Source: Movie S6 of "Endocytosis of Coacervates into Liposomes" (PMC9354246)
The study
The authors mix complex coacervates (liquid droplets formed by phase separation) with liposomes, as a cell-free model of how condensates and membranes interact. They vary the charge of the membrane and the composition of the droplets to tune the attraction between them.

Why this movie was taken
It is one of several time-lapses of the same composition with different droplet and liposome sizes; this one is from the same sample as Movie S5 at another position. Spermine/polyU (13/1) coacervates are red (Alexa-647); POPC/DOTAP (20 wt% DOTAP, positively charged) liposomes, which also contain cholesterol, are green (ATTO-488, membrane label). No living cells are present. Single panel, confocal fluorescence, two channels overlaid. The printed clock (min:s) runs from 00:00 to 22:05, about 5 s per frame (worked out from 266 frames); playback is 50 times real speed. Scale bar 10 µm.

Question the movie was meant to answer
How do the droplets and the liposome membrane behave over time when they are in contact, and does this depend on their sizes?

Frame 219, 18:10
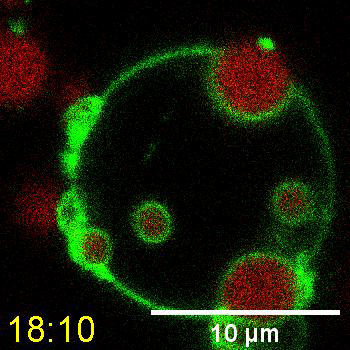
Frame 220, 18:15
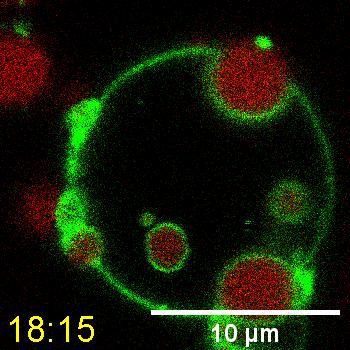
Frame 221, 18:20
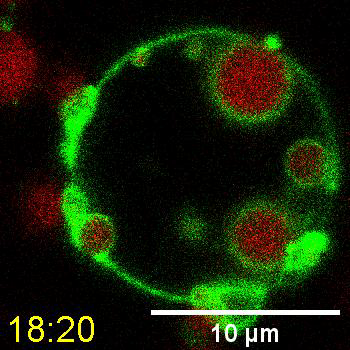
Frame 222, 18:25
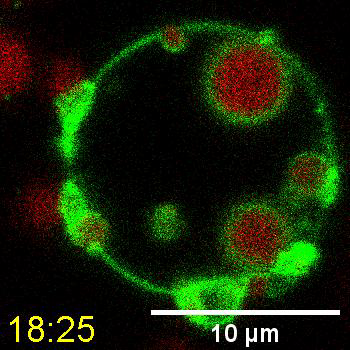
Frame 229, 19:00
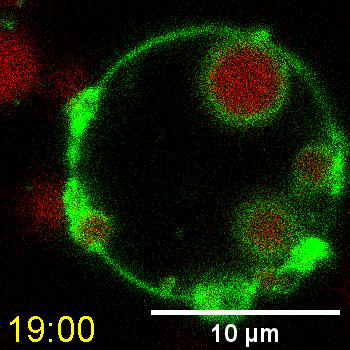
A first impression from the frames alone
Two separate large droplets go from partial to deep wrapping in the same 5 s interval. Seen: both droplets stay partly wrapped for about 18 min. Between 18:15 and 18:20 both become surrounded by lipid in section, although they sit several micrometres apart on opposite parts of the wall, and the rims persist to 22:05. Established: wrapping of separate particles on one vesicle is coupled through shared tension, spare area and volume. Inference: one global change (tension drop, gain of area, or release of the liposome from a tether) may have removed a common barrier, giving cooperative rather than independent engulfment. Tilt or refocusing of the liposome adds to the change, but the stationary, undimmed upper droplet argues against it being the only cause.

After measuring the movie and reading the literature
Liposome lurches; two droplets end up inside together
On one artificial vesicle, a droplet half-embedded for 18 minutes becomes ringed by membrane, and a second one jumps inward, in the same 5-10 s in which the whole vesicle lurches about 1 µm; cooperative swallowing was not tested.

The deciding tests, a Z-stack of the event, a tension or area readout and more liposomes, are not in this movie. What follows concerns one event, on one liposome, with two droplets.

Two droplets about 4 µm wide sit half-embedded in a liposome for 18 minutes, then both lie inside its outline within two frames. For the upper droplet this is real in section. Its lipid rim covers about 70% of the outline to frame 220 and 100% from 221 to the end, and its 1.1 µm protrusion beyond the fitted wall disappears, far beyond ordinary variation. Its section size and brightness hold, so it did not merely leave focus. The lower droplet is unresolved: it jumps 3 µm inward but begins leaving the focal plane, and before the jump a rim already surrounded most of it, partly under the scale bar and against a neighbouring liposome. The joint 'partial to deep wrapping' is thus established for one of two droplets.

The synchrony has a visible common factor. In that step the liposome lurches about 1 µm: its top wall moves 18.5 px and its left lipid clumps 12.5 px, while the upper droplet moves under 5 px and one outside droplet 0.1 px. Another outside droplet shifts 2.4 px and dims by a quarter, so the surroundings were not wholly still. The membrane moved past a nearly stationary droplet. A droplet resting on the coverslip with the liposome sliding over it could look the same in this plane, so a stationary, undimmed droplet does not argue against geometry.

Movement alone may not suffice. Two earlier, smaller lurches, at frames 173 and 198, left the upper rim unchanged: one of three lurches came with wrapping. That leaves room for an extra change, such as freed membrane. Against it, the fitted radius rises slightly, opposite to area consumption, though focal shifts make this weak. In Movie S4 droplets enter singly in the frames viewed, and neither S4 nor S5 showed a clear joint wrapping.

The source paper prints this movie as Figure S6b, with both droplets inside at 1105 s. It reports the near-20-minute partial state, suggests adhering droplets raise tension and slow wrapping, and warns about focal shifts; synchrony and lurch are not mentioned. Later work triggers fast condensate engulfment by adding membrane area. I favour a mechanical slip (about 55%), with cooperative wrapping and a section effect about 20% each.

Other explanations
1) Cooperative, tension- or area-mediated engulfment (about 20%). For: same interval on one shared membrane; lurches alone (173, 198) did not wrap the upper droplet, so some extra change may be needed. Against: wrapping established for only 1 of 2 droplets; fitted section radius rises 2.1 px at 221, opposite to area consumption, though focal shift and lipid reservoirs make this weak; no tension readout; n = 1. 2) Section effect (about 20%): the liposome slides over a droplet resting on the coverslip, so the rim closes in this plane while the underside stays bare. For: the droplet is nearly stationary; mean green and the set of visible structures change in that step; wall FWHM 8 px and upper rim 9-12.5 px exceed a free rim of 5 px, suggesting an off-equator plane (free-rim reference is 1 droplet in 1 frame); Fig. S5e,f shows droplets crowded at liposome bases. Against: the gap keeps growing to 266 (though partly because the liposome and droplet drift). The first reader's point (stationary, undimmed) does not exclude this. 3) Rigid roll: disfavoured by inference, not excluded; a roll about the left-right axis should send opposite droplets in opposite axial directions, yet both move inward in section; for the upper droplet alone, a tilt through the focal plane could still fit at extreme values. 4) Independent coincidence (about 5%): roughly 3/265 for the same or adjacent interval, post hoc. 5) Whole-stage jump or splice: rejected; the mid-left outside droplet stays within 0.1 px, frames differ and the clock is continuous.

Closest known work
Nearest opened: PMC9354246 (source; text and figures): same movie, same suggestion that several droplets share tension, but as slowing; what is left is only the coincident lurch and joint inward displacement in 1 event. PMC11187966 (opened, searched passages): light-made excess area triggers fast condensate endocytosis, several condensates per vesicle possible, multiple adhesion may raise tension; trigger imposed, no synchrony statistics in those passages. PMC11025115 (opened, passages): cooperative, sequential wrapping of touching rods, minutes apart; here the droplets are separated and change in one step. PMC4311713 (opened, passages): massive nanoparticle uptake, tension relief by pores, simultaneous uptake raised as a possibility. PMC9965763 (opened, passages): review; deflation lowers tensions and leads to complete engulfment. PMC9899248: abstract only. No report of joint engulfment of separated droplets after a vesicle slip was seen in 6 searches.

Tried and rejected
Whole-stage jump or splice: rejected. Upper droplet merely losing focus: rejected, radius and brightness constant. Every lurch wraps droplets: came out against; 2 of 3 lurches with a partly wrapped upper droplet did nothing, and frame 229 is uninformative because it was already ringed. Small right-hand droplet as plane marker: discarded, the search window caught the lower droplet after 221. S4 frame 46 as a repeat: not accepted, the wall is broken in the scan and internal droplets change focus; my component tracking there merged droplets and gave no usable count. Ordering of the two droplets: not possible at 5 s per frame.

